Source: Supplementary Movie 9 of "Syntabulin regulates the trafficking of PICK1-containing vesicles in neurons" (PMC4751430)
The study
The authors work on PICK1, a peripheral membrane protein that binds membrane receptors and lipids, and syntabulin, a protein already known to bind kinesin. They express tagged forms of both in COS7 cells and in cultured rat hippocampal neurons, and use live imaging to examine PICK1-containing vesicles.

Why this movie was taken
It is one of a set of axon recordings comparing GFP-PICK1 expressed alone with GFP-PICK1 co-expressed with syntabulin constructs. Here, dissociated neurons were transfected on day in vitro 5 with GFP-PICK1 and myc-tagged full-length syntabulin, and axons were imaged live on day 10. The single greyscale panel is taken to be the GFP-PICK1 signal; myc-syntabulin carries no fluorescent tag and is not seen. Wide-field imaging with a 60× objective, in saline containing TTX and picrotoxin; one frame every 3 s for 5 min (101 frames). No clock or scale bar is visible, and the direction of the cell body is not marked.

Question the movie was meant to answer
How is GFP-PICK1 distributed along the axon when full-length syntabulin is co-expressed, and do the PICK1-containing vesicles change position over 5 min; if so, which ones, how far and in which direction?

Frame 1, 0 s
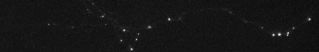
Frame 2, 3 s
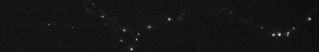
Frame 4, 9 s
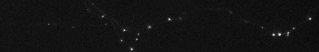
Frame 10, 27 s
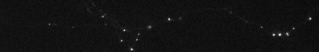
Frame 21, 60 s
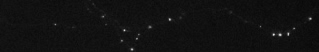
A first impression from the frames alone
One carrier sweeps up every discrete PICK1 punctum on its process, possibly including one that had run the other way. Seen: at the start the process holds the runner, a very faint punctum just ahead, a dim one farther on and another near the branches. By 219 s each has been met in turn, no discrete punctum is left at its old place, and the travelling spot is brighter. The last one had moved toward the runner at 120–126 s. Inference: PICK1 carriers may assemble in transit into a larger composite, and joining may reverse a carrier's direction. PICK1 dimerises and binds membrane through its BAR domain, so bridging of vesicles is conceivable, but overexpression could also make carriers sticky. The first meeting is the weakest, because that punctum is barely above background.

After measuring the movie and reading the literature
A moving vesicle collects two others, then splits
In one nerve fibre, a moving fluorescent vesicle meets two waiting ones and carries both off, growing brighter by about the amount they held, and a minute later the combined spot divides in two.

Axonal vesicles may travel singly or as packets that gain and lose members. The first reader saw one GFP-PICK1 carrier meet every punctum on its process and brighten. What could not be tested comes first: no second colour identifies the carriers, the resolution cannot tell fusion from tethering, no PICK1 mutant was imaged, and the other movies supplied no repeat.

In this movie there is one runner and three meetings. At two of three the waiting punctum leaves its place: fitted flux falls from 121 to 23 and from 156 to 34, against 36 at an empty point. The runner's net flux goes from 204-242 to 370-409 after the first of these and to 507-609 after the second, near simple addition. The total in the process stays level (838, 851, 801, 965±149) and falls to 292 once the runner leaves. Passing, exchange, bleaching and defocus do not predict all of this.

The earliest meeting is undecided. A faint signal persists there to the end, yet the site loses about half its light while the runner gains a little. It may be a fixed swelling from which a small part was taken. Nor did the last punctum run the other way for long: it took one step of about 4 pixels and waited about 75 s, so reversal by joining is weak.

Some measurements cut against tidy sums. The composite is brighter at rest than expected, dims in transit and is brighter again when stalled; the last punctum brightened on its own before being met; the background at the split is unsteady. I trust additivity to perhaps 20-30%.

After the second meeting the spot is on and off elongated for about 30 s, then compact. After frame 90 it divides, with flux about conserved: 647 to 373+287 by fits, 718±64 to 706±45 by boxes. I infer a tethered packet; fusion and fission remain possible.

In Movie 10, 0 of 3 clear passes gave a pickup. That movie used N-terminal syntabulin, but one movie each cannot show dependence on the construct. PICK1 alone had no runner. Overexpression remains a plausible cause, since full-length syntabulin raises PICK1 clustering (Fig 4D).

Fig 5A plots this kymograph, distal to the right, but the text reports mobility and direction only. Moving vesicle packets that acquire vesicles, merge and shed are already known in hippocampal axons (PMC2908741). What is left as new is one PICK1 carrier doing so twice in series. Dual-colour or photoconverted PICK1 at low expression, with BAR-domain mutants, would decide the cause.

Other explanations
1. Passing or exchange (R stops, B or C goes on, or they swap places): for, frame interval 3 s and no identity label; against, both sites empty, no spot is seen leaving leftwards, and the outgoing spot is brighter than R, B or C alone. About 5%.
2. Focus loss or bleaching of B and C just as R passes: against, needs two coincidences plus matching gains, and the process total stays level. About 3%.
3. Fusion into one organelle, later fission: for, compact spot from frame 55; against, elongation first and visible division later, neither decisive. About 25%.
4. Overexpression stickiness or syntabulin clustering as the cause: for, Fig 4D shows more axonal PICK1 puncta with full-length syntabulin than with Nt; against, nothing tested. Compatible with the best explanation.
5. A is purely a fixed swelling: for, the stripe persists; against, it loses about half its signal as R takes a little. Even odds.
6. Joining reversed C: weak; C made one ~0.6 µm step, inside the authors' 'vibrating' class, then waited.

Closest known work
Nearest: PMC2908741 (opened, passages). In hippocampal axons, transiting synaptic vesicle packets 'can readily acquire vesicles from synapses or intersynaptic regions to form new mobile units', with 'both merging and shedding events'. Same: moving packets gain and lose members. Differs: synaptophysin/FM-labelled recycling vesicles. Left as new: one PICK1 runner with syntabulin doing it twice in series with a flux budget.
PMC10527734 (opened, passages): multi-vesicle transport packets, syntabulin/KIF5B cargo; no PICK1 pickup in the passages read.
PMC3103415 (opened, passages): shared pause sites and syntabulin-SBD; no pickup in the passages read.
PMC4751430 (source, opened).
PMC3635866, PMC3635858 (not opened, abstracts): PICK1 in secretory granule biogenesis.

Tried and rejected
Exchange, focus loss and bleaching as full explanations: rejected by emptied sites, gains and a level process total. My first reading that A is only a fixed swelling was withdrawn after a check. 'Every punctum swept up' narrowed to 2 of 3. Repeat in Movie 10: 0 of 3 clear passes. Its box sums at x≈187 and ~210 do not settle anything; an apparent drop at x≈187 (625 to 421) came with a shift of the brightest pixel and was set aside. Free-width fits often hit the lower width limit (0.7 px), so apertures and boxes carry the budget; fixed-width fits gave the same order. 8-bit compressed movie: linearity unknown. One last search was refused for quota.

